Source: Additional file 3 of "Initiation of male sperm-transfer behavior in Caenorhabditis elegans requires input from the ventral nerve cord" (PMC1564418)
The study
The authors watch males mate under a high-magnification dissecting microscope to describe sperm transfer, then use mutants, cell ablation and tissue-specific rescue to ask which genes and cells control it.

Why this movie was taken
It is one of three movies in the basic description of sperm transfer, each covering a different part of it. A male tail lies against a hermaphrodite at her vulva, where the male inserts his paired copulatory spicules; sperm are stored in his seminal vesicle and leave through the vas deferens and cloaca. Single panel, transmitted light, colour camera; no fluorescent marker, so colours report nothing specific. The male is probably the wild-type reference strain (plg-1; him-5), 18-24 h after L4; partners in the assays were sluggish unc-31 adult hermaphrodites, 3-4 days after L4. Strain is not stated for this file. No clock or scale bar; frame interval and playback speed are not given.

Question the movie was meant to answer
What do the male's tail, spicules and any visible sperm do during this part of mating, and when does anything change?

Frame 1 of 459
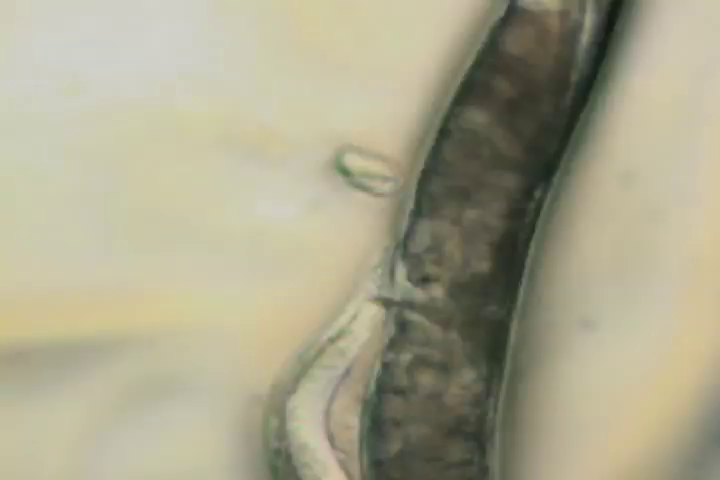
The male has his tail pressed against the hermaphrodite's vulva and is positioned to copulate. His slender, pale body arches away from her flank and returns to it at the tail. Her much wider body is dark, mainly because gut granules and, probably, retained eggs absorb and scatter the light; the oval object beside her is probably a laid egg.

In other work on *C. elegans*, hook and post-cloacal sensilla help the male find and stay at the vulva, and the SPC motor neurons drive the protractor muscles that push the two hardened spicules through it. The spicules anchor him and prop the vulva open, while their sensory neurons help time ejaculation. Sperm then leave the seminal vesicle, pass a valve into the vas deferens, and exit through the cloaca into the uterus. The study asks which cells and genes order these steps, so the key comparison is when sperm move relative to spicule insertion.

A short dark line runs from the tail tip toward her interior, which fits spicules at or already through the vulva, though one frame cannot separate insertion from prodding. No sperm can be recognised in the male's tail or in her uterus, so whether transfer has begun is unknown.

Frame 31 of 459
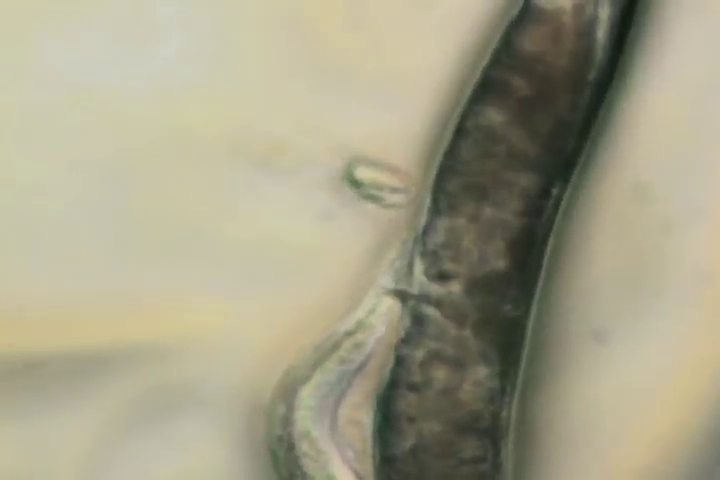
The male keeps his hold on the vulva, and the pair seems to have settled into a stable coupling. Both worms shift slightly relative to the egg, yet his tail and the dark line at its tip travel with her vulva and the line neither disappears nor shortens clearly. This favours spicules already lodged in the vulva over repeated prodding, although rapid, small thrusts could be missed. In other work, sustained contraction of the protractor muscles holds the spicules extended after penetration; that is probably what keeps him anchored here.

Just ahead of his tail, his body arch becomes somewhat more sharply bent, while the tail stays put. His body-wall muscles may be adjusting posture around the fixed attachment, or her small movement may be bending him passively.

No sperm stream can be recognised in his tail or her uterus, so this interval shows maintained attachment without detectable transfer.

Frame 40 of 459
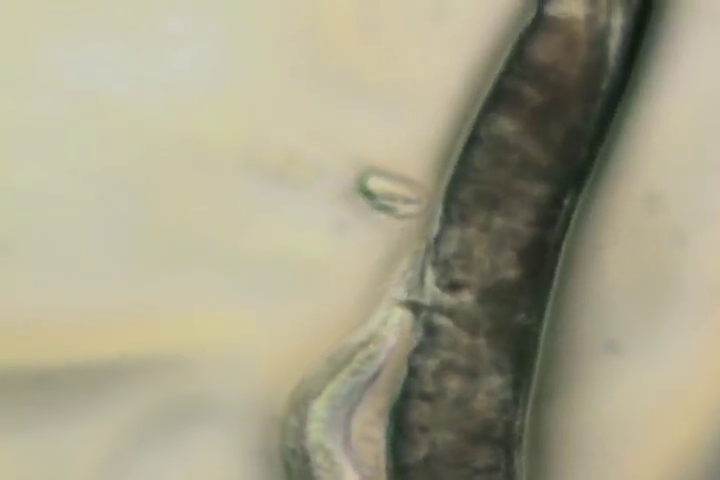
The pair stays locked at the vulva, with no visible change in the coupling. The worms, egg and nearby specks all shift together, so this is field movement rather than locomotion. Once that is discounted, the male's tail, the dark line reaching from it into the hermaphrodite, and his body arch keep essentially the same arrangement. The bending seen earlier does not clearly progress, which suggests that he is now holding his posture.

The persistent line adds modest support for spicules held in place by sustained protractor contraction, but small or fast thrusts could still escape notice. The hermaphrodite's flank and internal contents also keep their layout, so she is not visibly pulling away or bending, as expected if she is a sluggish *unc-31* partner. No moving sperm can be recognised in his tail or her uterus. He may be waiting for the signal to ejaculate, but these frames cannot show whether sperm have been released farther forward, in the part of his body outside the view.

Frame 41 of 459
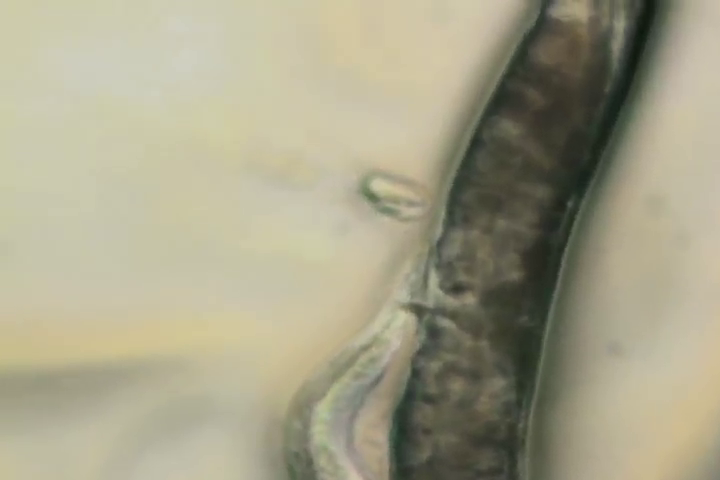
The coupled pair does not visibly change over this single-frame step. The male's tail, the dark line running from it into the hermaphrodite and the arch of his body keep their arrangement, and the small shift is shared by both worms, the egg and nearby specks, so it is field movement rather than muscle activity.

Inside the hermaphrodite, the pale and dark patches beside the vulva hold their places relative to her body wall. That gives no sign of her contents being displaced by entering sperm or by vulval or uterine muscle contraction, although her opaque gut and probable eggs could hide a small volume of sperm. So brief an interval fits a male still holding his spicules in place, but it adds almost nothing on whether ejaculation has begun.

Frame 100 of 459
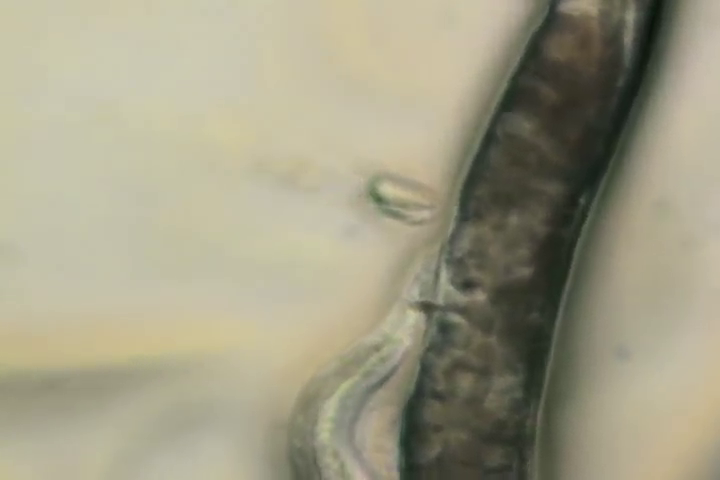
The male keeps his hold on the vulva through this longer stretch, which further supports lodged spicules over prodding. The dark line at his tail tip stays in register with the hermaphrodite's vulval region, without visible retraction or re-entry. Beyond the shared field drift, the pair eases slightly away from the egg as a unit, so the attachment moves with her rather than slipping along her flank.

The male's arch becomes a little rounder just ahead of the tail, mostly near the end of the interval. His body-wall muscles are probably adjusting posture while the tail stays anchored, although a small movement by her could bend him passively. This slightly weakens my earlier suggestion that he was holding a fixed posture.

The contents of his tail region look a little different as the bend changes, but no sperm stream can be followed. Her internal patches keep their arrangement beside the vulva, so nothing here shows that transfer has begun.

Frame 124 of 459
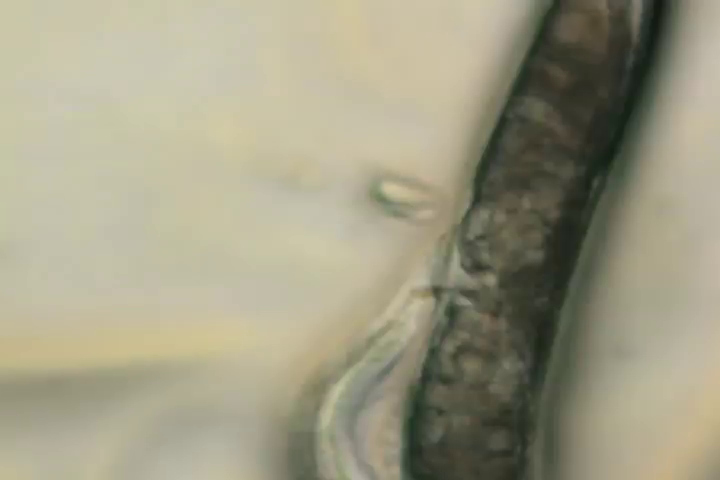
The coupling holds while the hermaphrodite slowly slides along her own long axis, carrying the male's tail with her. The egg stays nearly still as her flank, internal patches and vulva creep past together, so this is real movement of the pair rather than only field drift. The dark line at his tail keeps its place at her vulva throughout. A tail merely pressing on the surface could also be carried along, but staying in register this closely fits an anchor of lodged spicules. She may be crawling weakly, or he may be pushing her.

By the end, the dark line can be traced slightly deeper into her. The egg blurs and her contents sharpen at the same time, so a focus change probably reveals more of the spicules, and further protraction cannot be concluded. The clearer granular mass beside the vulva, perhaps retained embryos, is likewise not evidence of entering sperm. His arch shows no clear active change beyond that refocus, and no sperm stream is recognisable.

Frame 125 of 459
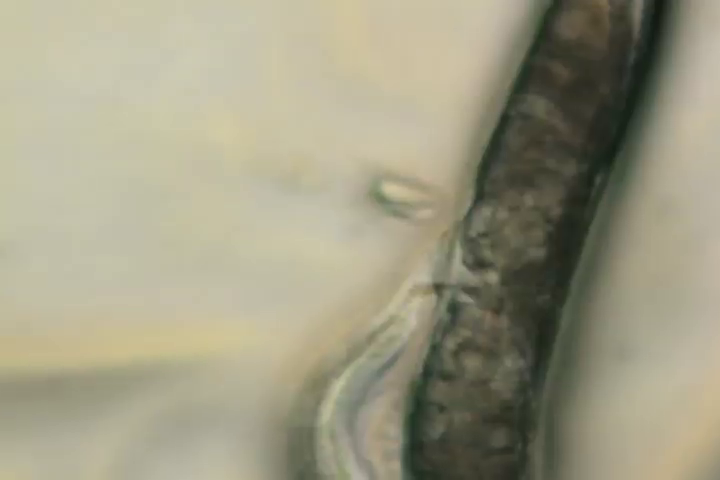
The coupling does not visibly change over this single-frame step. At most, the pair continues its slow slide along the hermaphrodite's long axis: the male's tail, the dark line at its tip and the granular mass beside her vulva all creep slightly in the same direction, while the egg barely moves. The displacement is close to the limit of what two frames can resolve.

The line crosses her body wall at the same place and reaches about as far into her, so I see no thrust or withdrawal. That fits spicules still held extended by their protractor muscles. Its unchanged reach also gives no sign of the further protraction left open in the last note.

The pale longitudinal band in the male's tail region keeps its shape and no material can be followed along it, so there is still no visible sign of sperm passing toward the cloaca.

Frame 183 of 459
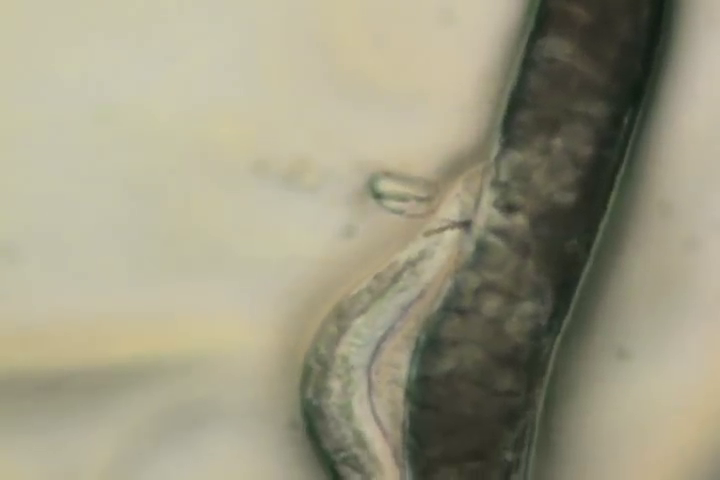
The male withdraws his spicules from the vulva while his tail stays in place. Early in the interval the dark line inside the hermaphrodite disappears, and a longer oblique, forked line appears inside his tail, ending at her body wall. The inner stretch vanishes during a refocus, which hides the exact moment. Focus then returns to about that of the first hundred frames, when the inner stretch was plain, so focus alone does not explain its loss. A tilt of the tail could contribute, but the line lengthens in him as it is lost from her, and turns from crossing her wall at right angles toward his own long axis, as two spicules drawn back toward their resting position should. In other work, retraction follows an average of about 94 s of insertion (PMC4103683), and probably needs the protractors to relax and the retractors to take over.

The pair meanwhile slides about half her body width further along her axis. His tail keeps step with her vulval region after the spicules leave, so it is holding on without that anchor, while his arch lags and the part between arch and tail stretches.

A pale band, possibly the vas deferens, is now clear; the thin dark line beside it is probably his ventral edge against the gap between the worms. No material moves toward the cloaca.

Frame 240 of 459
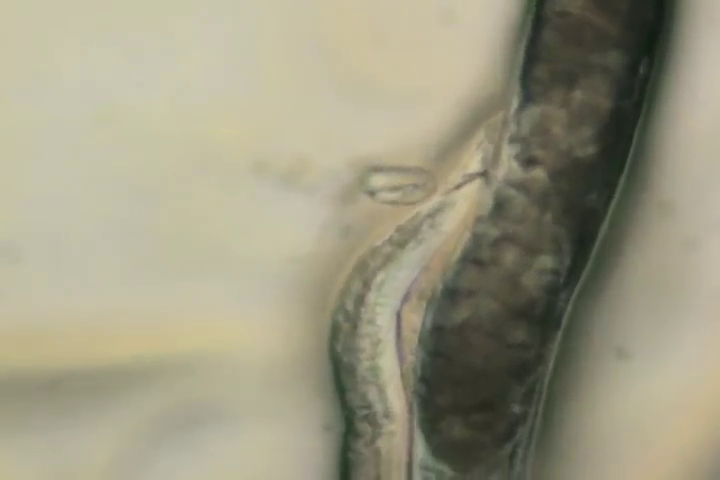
The male keeps his withdrawn spicules inside his tail while the tail itself stays on the vulval region. The pair continues along the hermaphrodite's long axis by about two fifths of her body width, fastest at first and then slowing, and his tail, the dark line at its tip and the granular patches beside her vulva advance together. Unlike before, his arch now advances about as far as his tail, and it flattens steadily toward her flank. He is no longer simply being stretched between a lagging arch and a tail moving with her. His body-wall muscles may be relaxing the bend as he follows her, but a pull from her or movement of his unseen front half could do the same.

The dark line, probably the spicules, ends at her body wall and does not regain the stretch inside her, so he is neither re-inserting nor visibly prodding. Tail pressure and contact must now hold the pair together without a spicule anchor. The pale band, possibly the vas deferens, straightens with the body and remains continuous. No material can be followed along it toward the cloaca, so sperm transfer is still undetected.

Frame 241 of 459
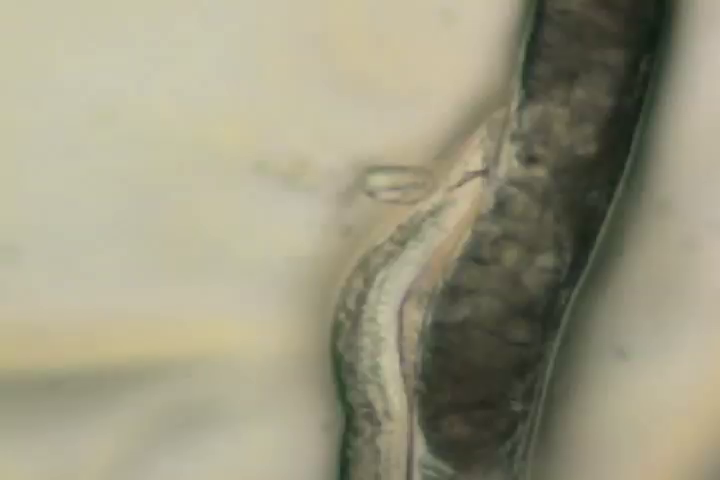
The male's contact with the vulval region does not visibly change over this single-frame step, so the slide along the hermaphrodite's axis and the flattening of his arch show no resolvable further progress. The dark line, probably the withdrawn spicules, still ends at her body wall at the same place and angle, with no thrust toward her.

The pale band in the male stays continuous and about equally wide up to his tail. It lies on the side facing her, which near the tail is his ventral side, while the granular tissue on the opposite side is probably his intestine. That arrangement modestly supports reading the band as the vas deferens. Its fine texture differs slightly, but so does the texture of her tissues and the egg, so this is image variation rather than flowing sperm. No bolus or bulge moves toward the cloaca, and transfer remains undetected.

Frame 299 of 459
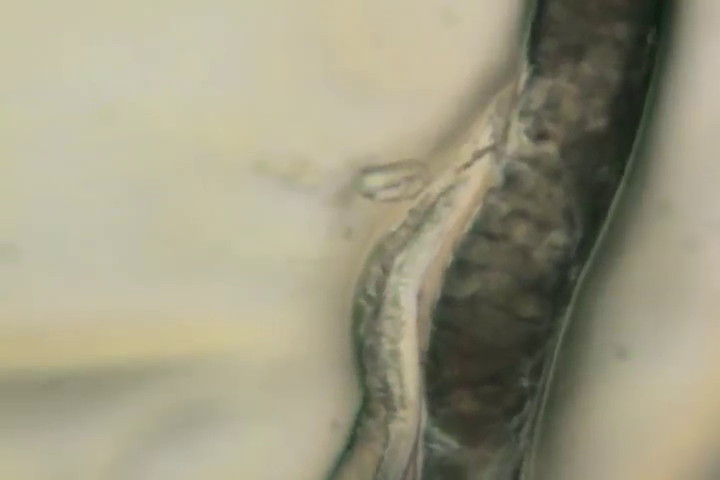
The male reshapes the body in front of his tail while the tail stays on the vulval region. His tail and the hermaphrodite's internal patches advance together, by about a fifth of her body width, so he is not yet slipping along her. The inner side of his arch settles against her flank, narrowing the strip between them. From about the middle of the interval, his more anterior body swings away from her, adding a counter-bend. That is more than the earlier flattening and probably reflects changing dorsal-ventral body-wall muscle activity, although movement of his unseen front half could impose it.

The oblique dark line, probably the withdrawn spicules, stays inside his tail and ends at her body wall, without visible thrusting. The tail therefore keeps its site through the bending without a visible spicule anchor, presumably by ventral apposition.

The presumed vas deferens stays continuous and bends with him. Its fine texture varies, but no bulge or granules can be followed toward the cloaca, so the posture change cannot be tied to ejaculation and transfer remains undetected.

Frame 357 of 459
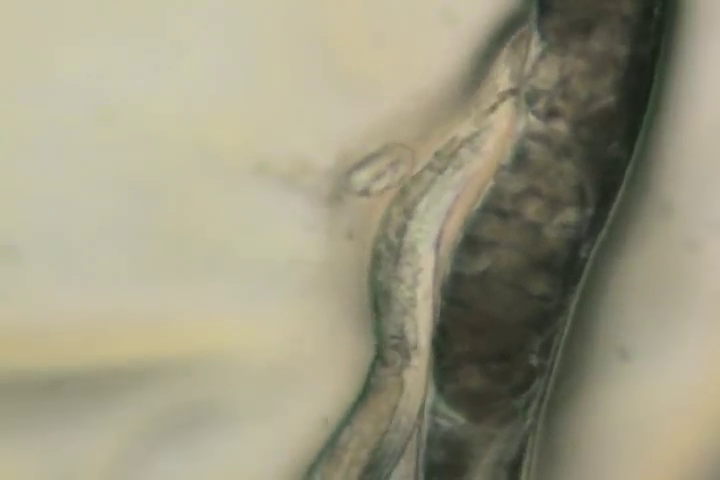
The male leaves the vulval site by driving his tail backward along the hermaphrodite. Both worms move on together at first, but her internal patches then nearly stop while his tail continues steadily, slipping past them by about a quarter of her body width. The oblique dark line goes with the tail and by the end meets her wall beyond the dark patch next to the vulva that it had lain short of. With no visible spicule stretch left inside her, nothing is seen to hold him there. In other work, the PCA neurons of the post-cloacal sensilla monitor relative sliding between the partners (PMC9802279); whether they respond here is unknown.

His more anterior body briefly swings back toward her, then away again, renewing the counter-bend, and late in the interval the arch flattens toward her. This reversal probably reflects alternating dorsal and ventral body-wall muscle activity, feeding body length toward the tail. The egg also tilts beside his back, probably nudged by his body.

Smoother tissue ahead of the granular region enters view as he moves backward; its identity is unclear. The presumed vas deferens shows no traceable bulge or stream, so transfer remains undetected.

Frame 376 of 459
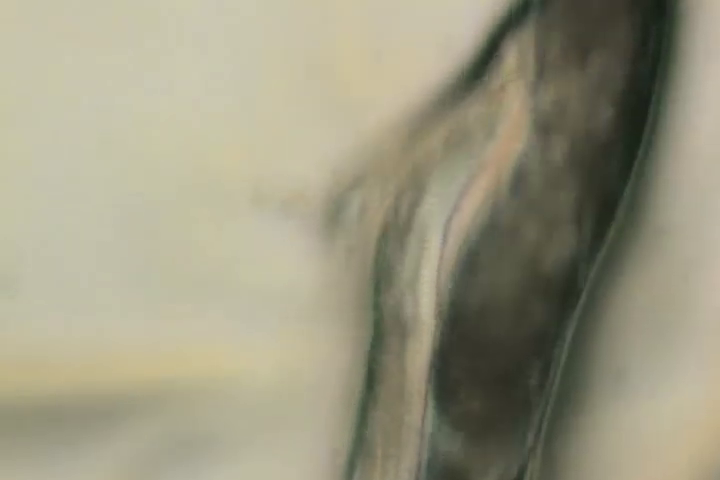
The male speeds up his backward slide along the hermaphrodite while swinging the more anterior part of his body in against her flank. Her internal mass and body wall hold still as his tail passes them by about a third of her body width, most of it in the second half of the interval, so the movement is his. The swing removes the counter-bend he had renewed, and his body now lies nearly parallel to hers. Straightening feeds length toward the tail, so a change in dorsal and ventral body-wall muscle activity probably drives both, although movement of his unseen front half could contribute.

The oblique dark line, probably the withdrawn spicules, travels with the tail and ends at her body wall progressively farther from the vulval site. Tail contact is thus kept while the place of contact changes. At the very end the line all but disappears, but the egg and her granular contents blur simultaneously, so this is a focus shift and cannot be read as a spicule movement.

The presumed vas deferens remains continuous, without a travelling bulge or stream, so transfer is still undetected.

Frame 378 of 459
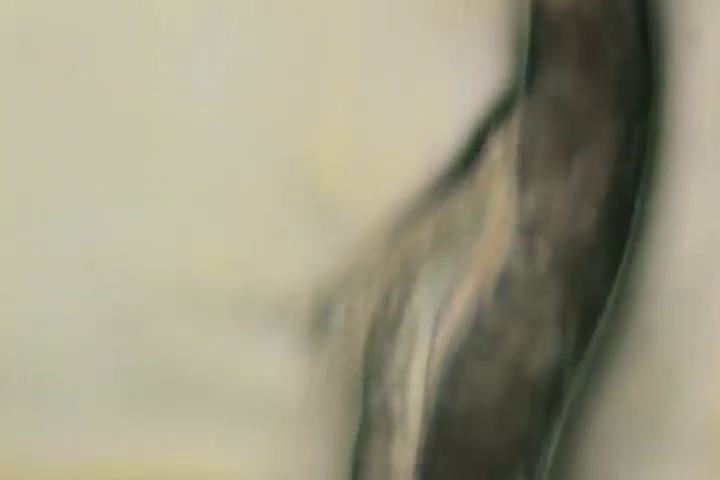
The male goes on slipping backward along the hermaphrodite in his straightened posture. Most of the large shift over these two frames is the field moving, because her tissues and the background move equally. His body lags behind that shared movement by a little under a tenth of her body width, in the direction of his tail, so the slide continues during the field movement.

The shift brings the end of his tail into view, where it tapers onto her flank without a visible gap. Close tail contact therefore persists. The spicules are no longer distinguishable in the blur, so their state cannot be judged here.

Two pale strips, separated by a thin dark line, run through the region facing her. The slender one nearest her is probably the narrow gap between the two worms, since it is continuous with the open space under his arch, and the dark line is then his ventral edge. The wider strip inside him remains the candidate for the vas deferens. It shows no travelling bulge or granules, and sperm transfer remains undetected.

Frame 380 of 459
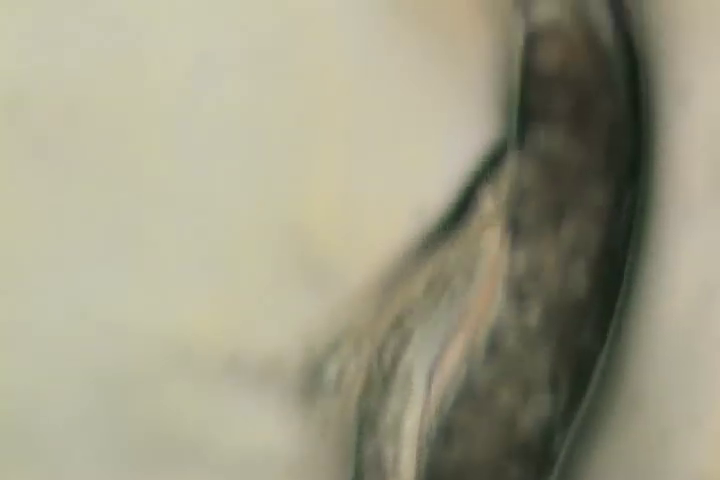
The male's tail keeps its contact and slips only slightly farther along the hermaphrodite. His tail end and her granular contents shift together by nearly the same amount, which is the field moving. The small remainder, about a twentieth of her body width in the direction of his tail, continues the earlier slide without any sign of a thrust.

Both animals' tissues sharpen as focus improves. The male's tail still meets her flank without a visible gap, so the close contact reported in the last note holds at better resolution. The thin dark line along the strip nearest her persists and is probably his ventral edge rather than a spicule. No shaft can be traced across her body wall, so there is no sign of renewed insertion.

The wider pale strip inside him, possibly the vas deferens, has a clearer texture, but with the refocus this cannot be read as sperm arriving, and no granules or bulge advance along it. Transfer is still undetected.

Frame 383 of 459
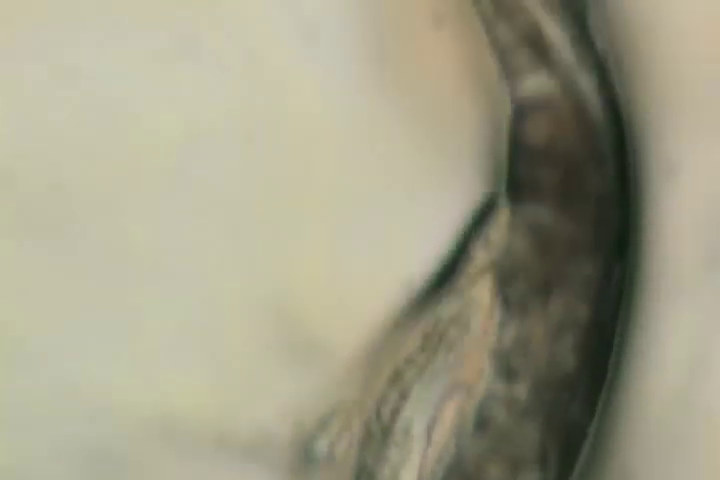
The male slips further backward along the hermaphrodite. The field moves between two of these frames, carrying both worms, but his tail moves less than her body does, by about a tenth of her body width in the direction of his tail. The stillness before it is repeated images, so it gives no evidence that he paused.

The shift exposes more of the darker body beyond the contact point. Its dense, granular tissue stops abruptly at a pale transverse gap, and a narrower, paler region follows, with a pale strip along the side away from the male. The dark part is probably intestine, and the gap could mark where it meets another organ or simply a break between gut and gonad; one view cannot decide.

A faint oblique line in his tail may be the spicules, but no shaft can be traced across her body wall. The pale strip inside him carries no bulge or granules toward its tip, so there is no sign of renewed insertion and transfer remains undetected.

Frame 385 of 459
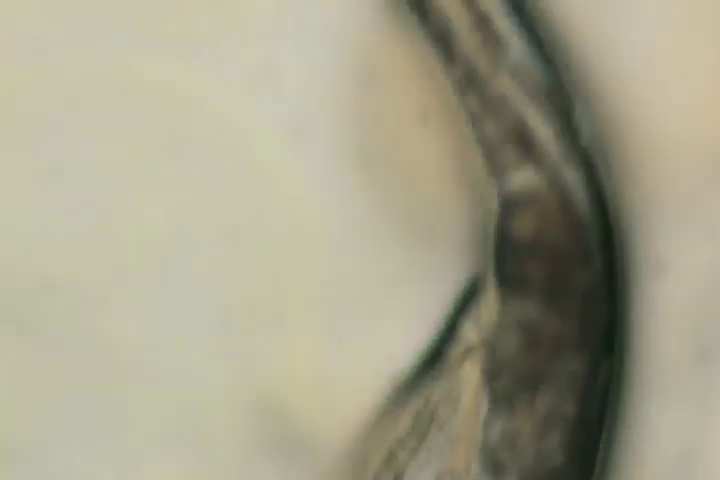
The male stays in contact and keeps slipping slowly backward along the hermaphrodite. Most of the apparent motion is the field, which carries both bodies in the same direction. Beyond that shared shift, his tail end comes slightly closer to the pale gap in her body, by about a twentieth of her width. The step is small and blurred, but it has the same direction as the slide that preceded it.

More of her body is now exposed beyond the gap. The pale strip at its outer side continues past the gap and slants toward the middle, flanked by granular tissue, so the gap interrupts the dark tissue, probably intestine, but not the whole body. The strip could be gonad, gut lumen or an organ boundary. Her outline runs on without a break from the contact site, so this is the hermaphrodite, although with no head or tail end in view I cannot say which way she faces.

A short oblique line in his tail, probably the withdrawn spicules, is faintly visible and ends near her wall. No bulge or moving granules can be followed, so transfer stays undetected.

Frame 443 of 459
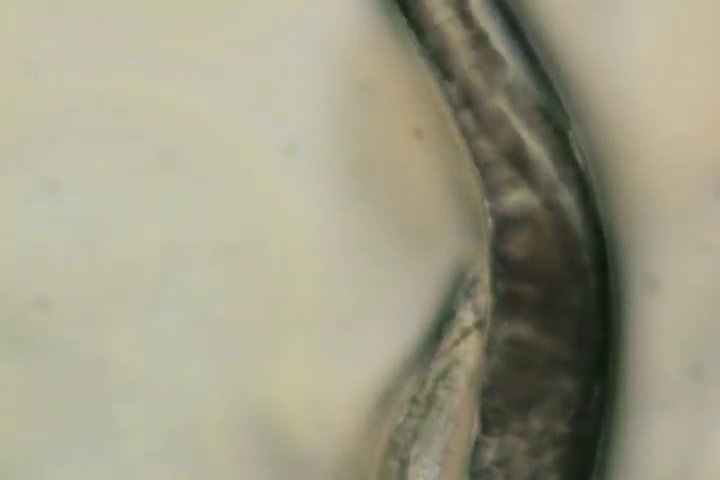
The male's tail stays in contact with his partner but creeps slowly along her flank. The field moves at the start of the interval and then stops. After it stops, her gap, the transverse marks in her intestine and the background stay fixed while his tail moves on, so the creep is his own. He covers about a quarter of her body width in all, gradually and without back-and-forth thrusts, and then slows almost to a halt. His body-wall muscles are probably still pushing the tail backward.

Sharper focus shows a short, oblique dark line in his tail reaching her body wall. Its course fits the spicules lying withdrawn in his tail with their tips at the contact, and no continuation can be traced inside her. Light prodding remains possible, but renewed insertion does not fit a tail that moves steadily along her.

Granular texture is clearer in his tail, but no granules advance and her internal tissues keep their order; transfer remains undetected.

